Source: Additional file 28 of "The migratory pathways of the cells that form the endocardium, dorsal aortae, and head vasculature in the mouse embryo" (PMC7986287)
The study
The authors use fluorescent reporter mice (Tal1-cerulean and Flk1-GFP), with fixed and live 3D imaging, to ask where the cells that form the lining of the embryo's first vessels and heart come from.

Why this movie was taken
It is the live Flk1 recording, made alongside live Tal1 recordings. Flk1 is a VEGF receptor; at early stages it marks vascular and blood progenitors but also cells that give rise to heart and skeletal muscle. A live embryo, E7 at the start, carries the Flk1-GFP reporter and is cultured in rat serum at 37 °C; no treatment is mentioned. Single panel: green is Flk1-GFP (maximum projection of a two-photon stack, 9 µm z-steps), grey is the sharpest brightfield slice. A = anterior, P = posterior. One stack every 10 min 35 s for about 14 h; field of view 760 × 760 µm; no printed clock or scale bar.

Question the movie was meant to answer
Where are the Flk1-GFP cells, and do their position, shape and brightness change over time?

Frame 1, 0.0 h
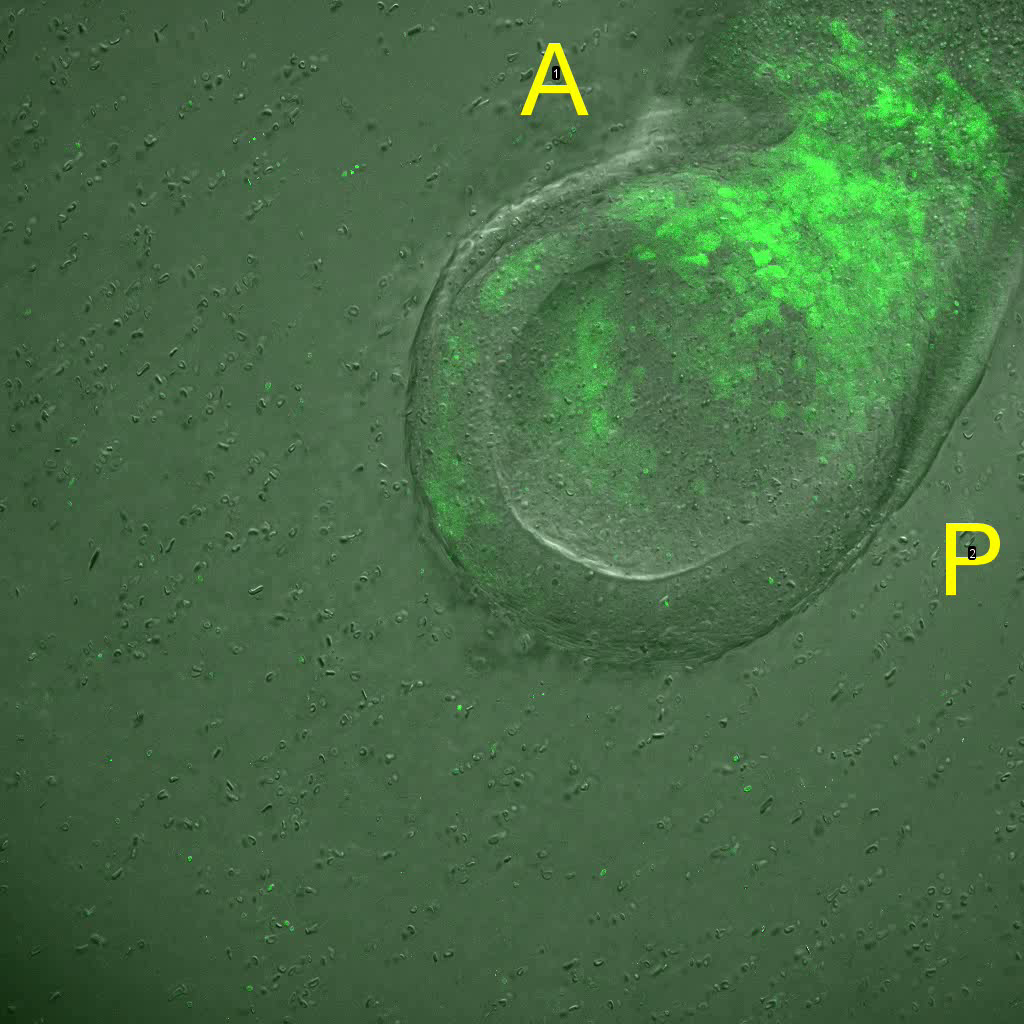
The embryo is a gastrulating egg cylinder, with an epiblast-lined cup around the amniotic cavity and extra-embryonic tissues at its proximal end. In mouse embryos of this age, epiblast cells leave through the posterior primitive streak and spread as mesoderm between epiblast and endoderm. Early-leaving cells supply the yolk sac, and others reach the anterior and lateral regions that form the heart and first vessels. VEGF signalling through Flk1 supports endothelial and blood development, but the reporter alone cannot assign fate because heart and muscle precursors also express it. The recording asks whether positive cells move, change shape, or switch the reporter on or off in place.

Flk1-GFP is already active and regionalised. The strongest cells crowd the proximal and posterior-lateral embryo and continue into the extra-embryonic region, probably including yolk-sac mesoderm. At the anterior-distal edge of this domain, individual bright cells, some elongated, stand apart, as migrating or newly activated cells might. Weaker cells already occupy the anterior side and a band over the cavity, probably a mesodermal wing, while the distal tip is almost negative. Because the projection merges depths, cells seemingly inside the cavity probably lie in its wall. One frame cannot separate migration from local activation.

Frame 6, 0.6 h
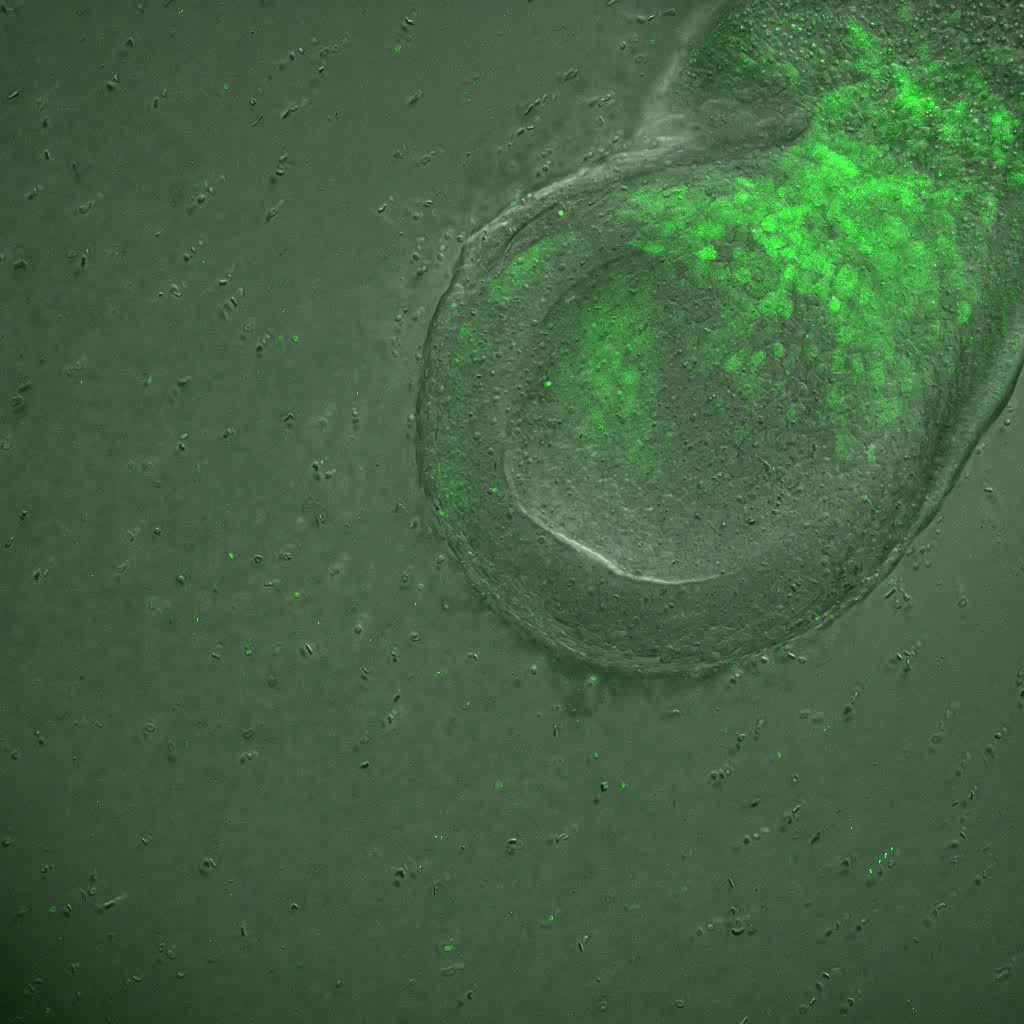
Flk1-positive mesoderm keeps its regional layout while cells along its anterior-distal margin change shape and spacing. One bright, elongated margin cell becomes compact and round between 0.2 and 0.4 h and stays so at 0.6 h. It may be rounding for division or withdrawing a protrusion, but no daughter pair is visible. Farther distally, a few positive cells now stand out separately where signal was fainter and more diffuse. They may have spread apart, raised reporter expression or come into clearer view.

The proximal-posterior domain and the weaker band over the cavity both persist, and neither clearly invades the negative distal tip. Much of their displacement matches a shift of the whole embryo, so it is not evidence of migration. In other live studies, mouse embryonic mesoderm nets only about 40 µm in 2.5 h along a meandering path (PMC6450669), so little net advance is expected yet. The strong domain, the band and the anterior side all dim slightly, and so does the cell-free medium, so the anterior dimming is not good evidence of reporter loss.

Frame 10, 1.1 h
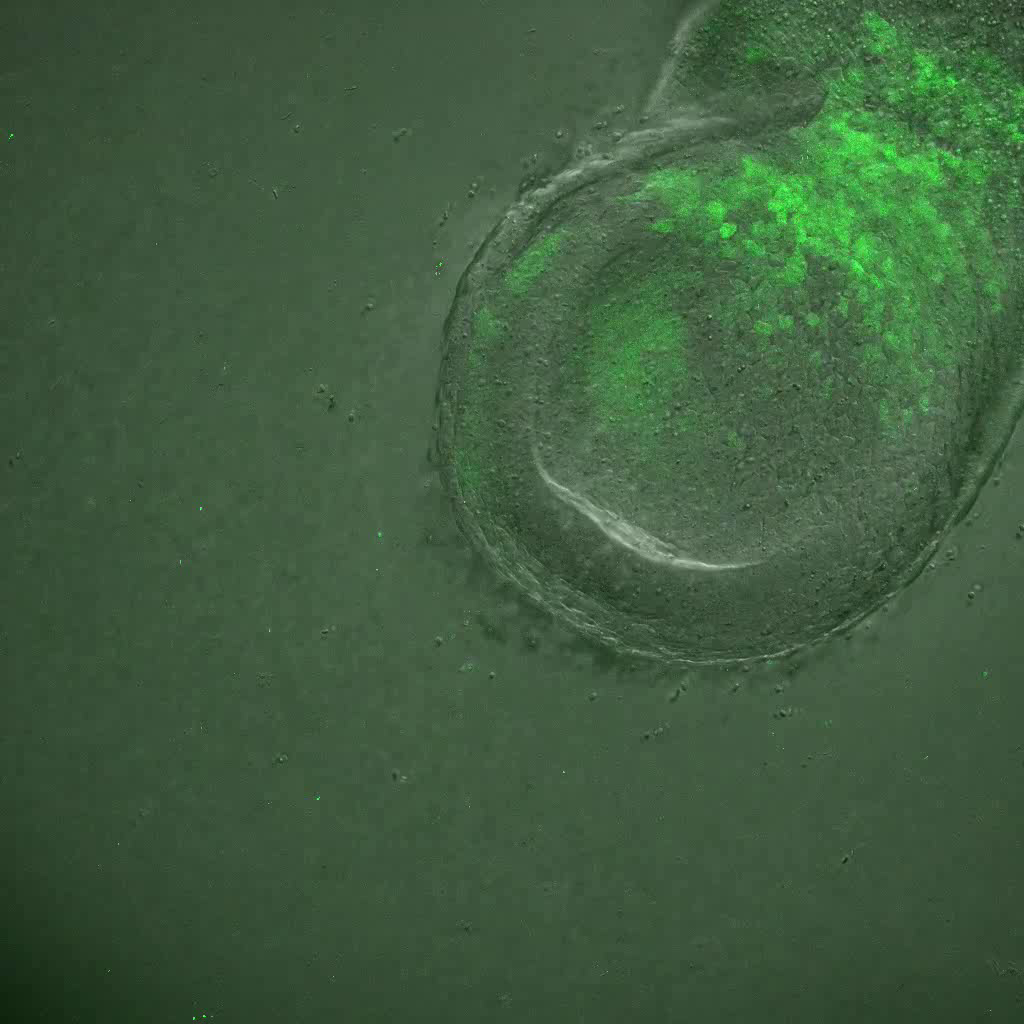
The embryo is turning slightly, and this explains most of the apparent movement of its Flk1-positive mesoderm. The spaced cells along the anterior-distal margin and the faint posterior-distal strand shift proximally and posteriorly, farther than the embryo's outline does. They largely keep their order, as cells on the near wall would if the cylinder rolled. The strand's apparent retreat is therefore weak evidence for reversed migration. The band over the cavity moves less and blurs from distinguishable cells into a haze, so it probably belongs to the deeper, far mesodermal wing.

Since the start, the brightest mesoderm has dimmed by about a fifth, but so has the cell-free medium, so this is mostly an imaging change rather than reporter shut-off. The band has lost over 40%, more than that explains; depth or tilt could add to it. The bright margin cell stays compact, becoming somewhat oval and then angular, with no daughters, so rounding for division is now less likely. A faint, isolated positive cell, distinguishable from 0.7 h, lies distal to the spaced group, either a scout or a newly activated cell. The proximal-posterior stronghold persists, and the distal tip remains almost negative.

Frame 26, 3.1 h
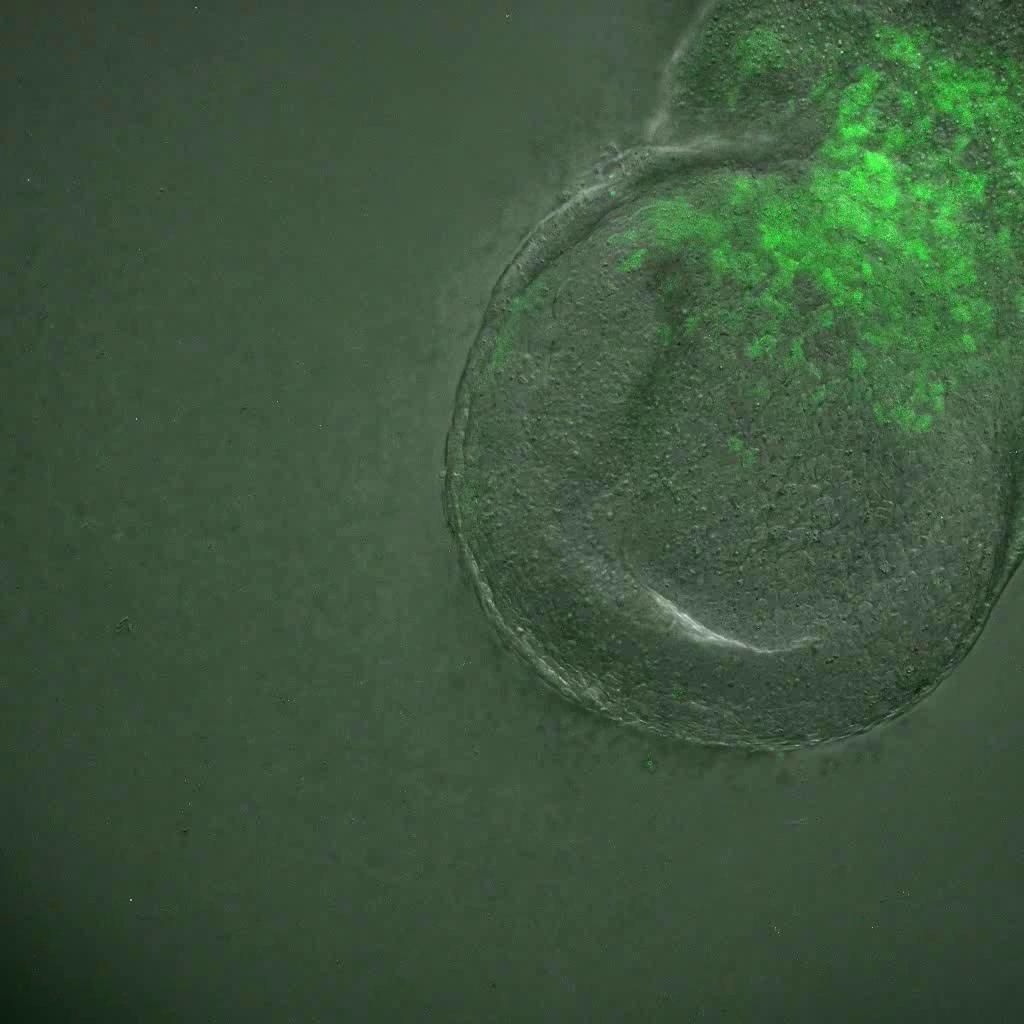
The egg cylinder enlarges while its Flk1-positive mesoderm keeps its proximal-posterior bias. The distal wall moves about 60 µm, more than the proximal constriction does, so growth probably contributes along with drift and rolling. The posterior-distal positive cells hardly follow it, leaving the negative distal territory larger; this is not clear evidence of distal invasion. These cells do brighten and gather into a more distinct cluster after 2.1 h, through stronger reporter expression, crowding or a better view.

The band over the cavity fades from about 1.7 h and is nearly gone by 3.1 h, as the cavity's anterior border changes and anterior signal weakens. Rotation or deeper tissue could hide this probable far wing, so reporter shut-off is not established. The compact margin cell remains recognisable to about 2.5 h without visible daughters, then merges into its neighbours. More positive cells appear in the anterior extra-embryonic region, by spreading, activation or rotation into view.

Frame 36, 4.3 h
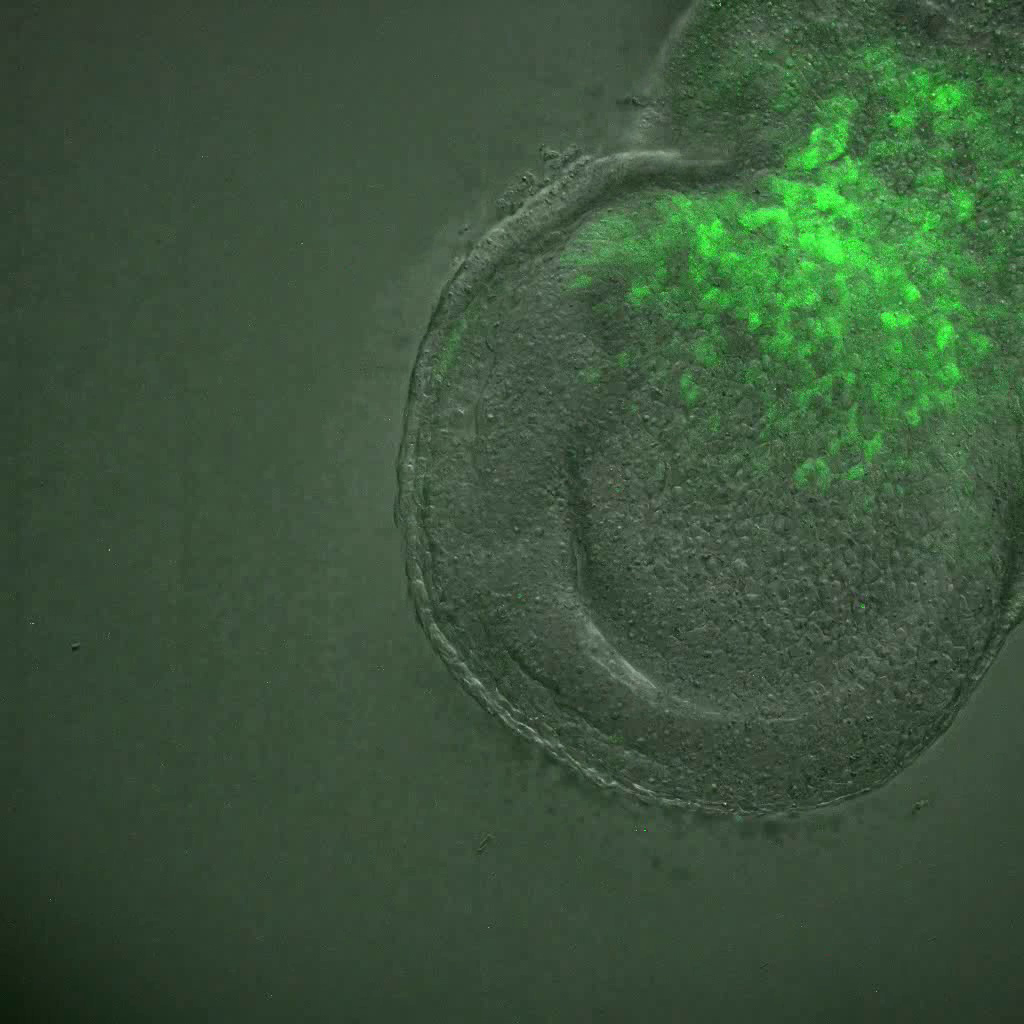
The growing egg cylinder carries its Flk1-positive mesoderm along; cells show little independent advance. From 3.1 to 3.7 h the posterior-distal cluster barely moves distally, then shifts in steps as the distal wall does. By 4.3 h both have gone about 45-50 µm, so the negative distal territory does not shrink. The cluster and the spaced cells also move about 55 µm anteriorly, broadly in order and with the cavity border, somewhat farther than the anterior wall. This suggests growth plus rolling, now opposite to the earlier turn, though some active migration could be hidden within it.

Reporter signal rises across the embryonic domain, especially between 3.7 and 4.0 h. GFP accumulation is possible, but so abrupt and shared a gain could equally reflect less tissue over the cells. Distal-edge cells stand out as rounded or elongated profiles separated by gaps, without forming an evident vessel network. The isolated distal cell is lost after 3.3 h, and anterior extra-embryonic signal fades, by shut-off or rotation from view.

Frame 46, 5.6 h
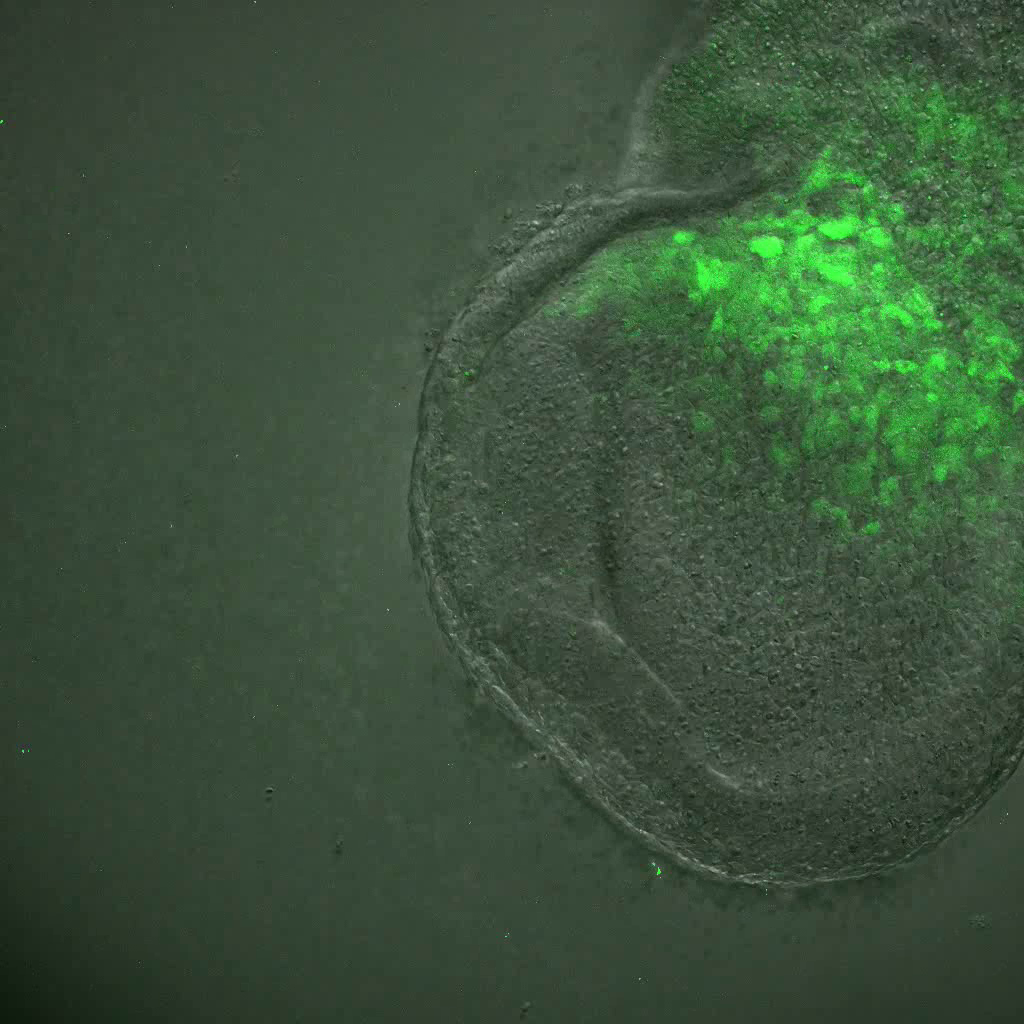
Flk1-positive cells at the proximal edge, by the embryonic/extra-embryonic boundary, are rearranging locally. Between 5.0 and 5.2 h the crowded group resolves into fewer, smoother, very bright profiles, and bright cells border a dark gap that persists to 5.6 h, reaching roughly 40 µm across. A smaller, narrower loop stood here at 4.3 h, so the gap may have widened or turned into view. In other studies yolk-sac endothelium keeps high Flk1 while neighbouring blood progenitors lose it, so an early endothelial arrangement is possible. A lumen is not shown, and bright profiles may be single cells or merged neighbours.

Elsewhere, growth and drift still dominate. The distal wall moves about 50 µm, the proximal constriction only about 25 µm, and the distal-edge cells about 40 µm, so they do not invade the negative territory. These cells briefly form elongated, branching contacts near 4.6 h, then become sparse and dim. Proximal anterior signal strengthens while some extra-embryonic cells blur, so the reporter is not rising uniformly.

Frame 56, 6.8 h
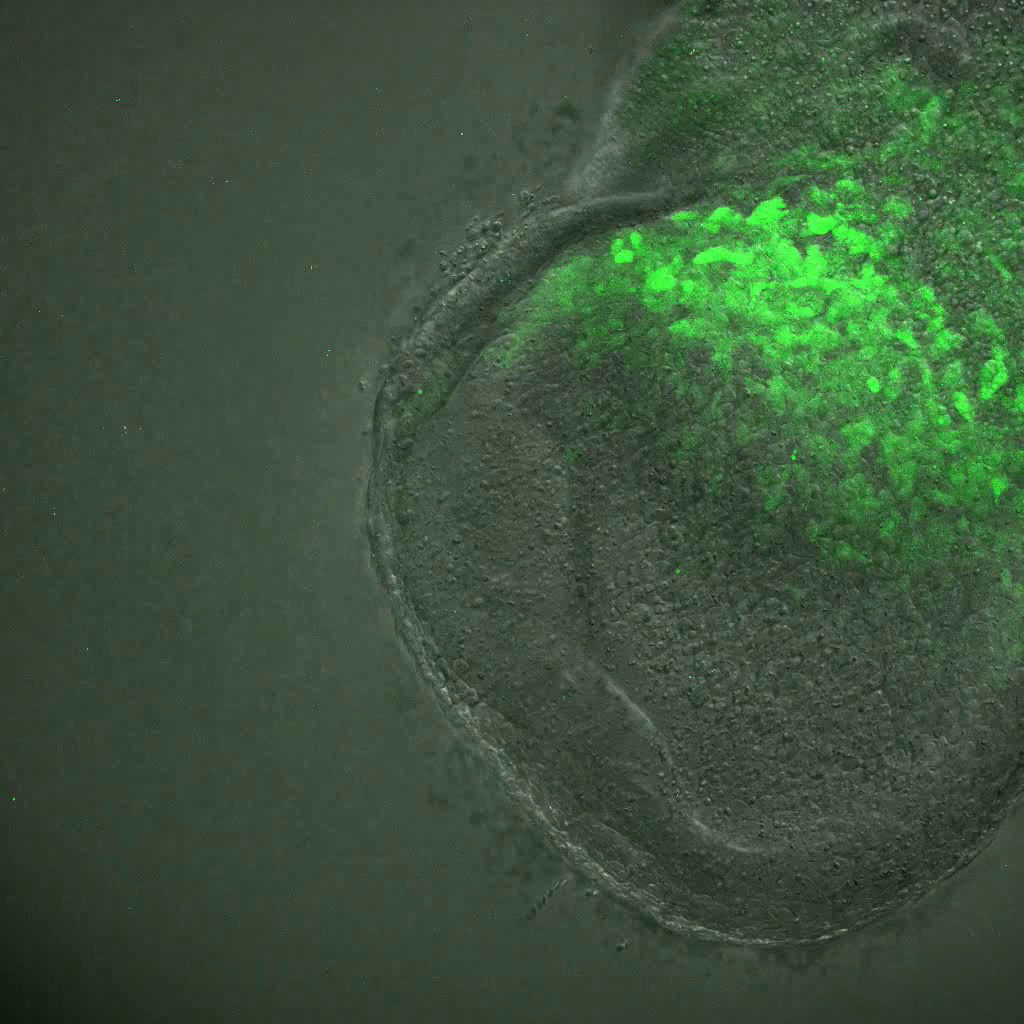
Flk1-positive mesoderm is becoming denser and brighter beside the embryonic/extra-embryonic boundary, where several anterior-proximal cells now lie as elongated profiles parallel to the fold. They may be spreading along the boundary, although touching neighbours could look the same. Farther posterior, bright cells beside the boundary also become narrower and aligned from about 6.4 h. This could be early endothelial shaping, but no continuous vessel is evident. The gap seen at 5.6 h closes or turns from view by 6.2 h, weakening its reading as a developing lumen.

The leading bright anterior cell resolves into two or three small round bodies by 6.6-6.8 h, through division, fragmentation or separation of overlapping cells. It moves about 40 µm anteriorly with the constriction, so that travel is not independent migration. Weaker signal reaches farther along the anterior wall, perhaps through mesodermal spread, activation or rolling. The distal wall moves about 45 µm, much of it abruptly between 6.2 and 6.4 h, while distal-edge cells lag and the tip stays negative.

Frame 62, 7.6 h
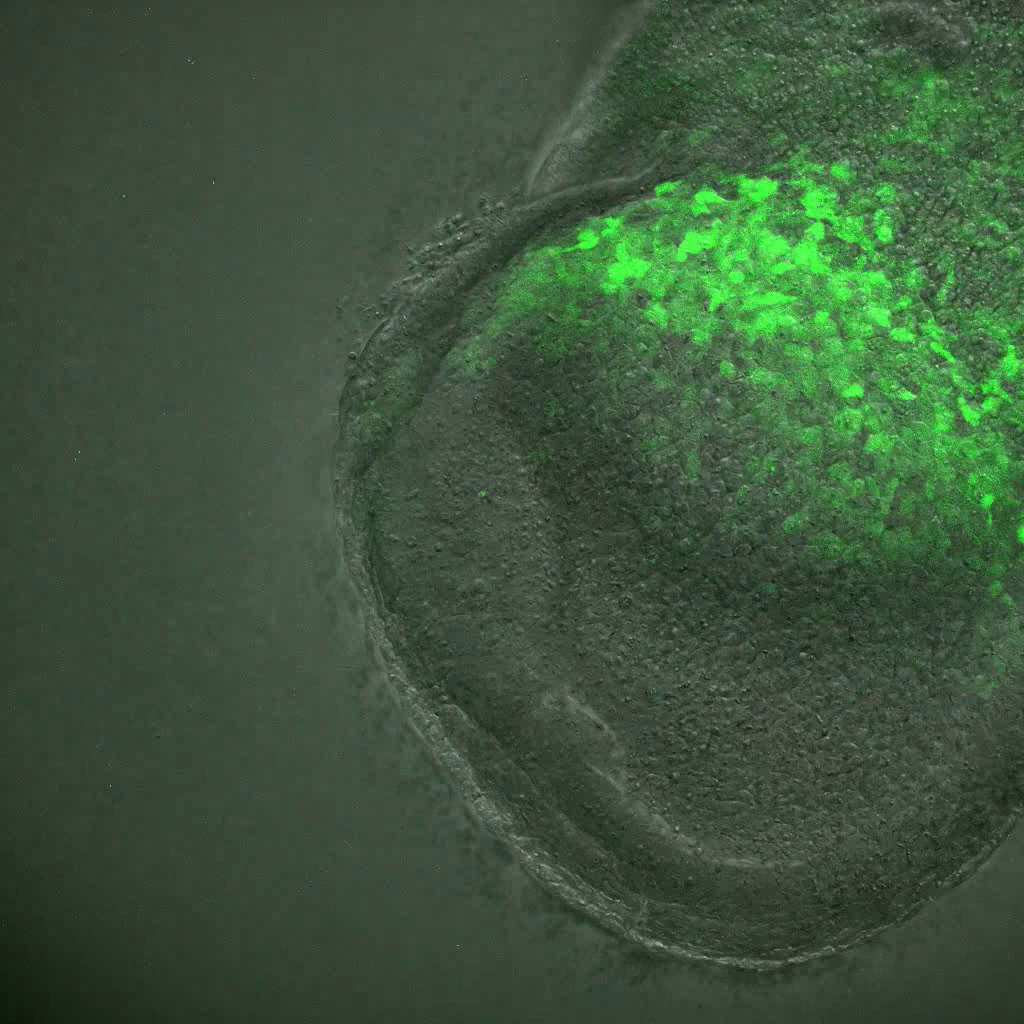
Flk1-positive cells at the anterior-proximal edge are changing shape faster than they change place. The small round bodies leading this group remain distinct until about 7.1 h, then give way by 7.2-7.3 h to an elongated profile with a tip pointing anteriorly along the boundary. Respreading favours division or separating neighbours over the fragmentation I considered earlier, although daughters cannot be traced with certainty. Their roughly 25 µm anterior shift matches that of the embryo wall, so the extended tip does not establish independent migration.

Just behind them, a bright cell arches around a round gap at 6.9-7.1 h, but both arch and gap are gone by 7.2 h. Like the earlier gap, this was probably shifting cell contacts rather than a lasting lumen.

Weaker signal becomes clearer within the anterior wall, probably spreading or newly activated mesoderm, possibly including heart precursors, though rolling could contribute. The distal tip stays negative.

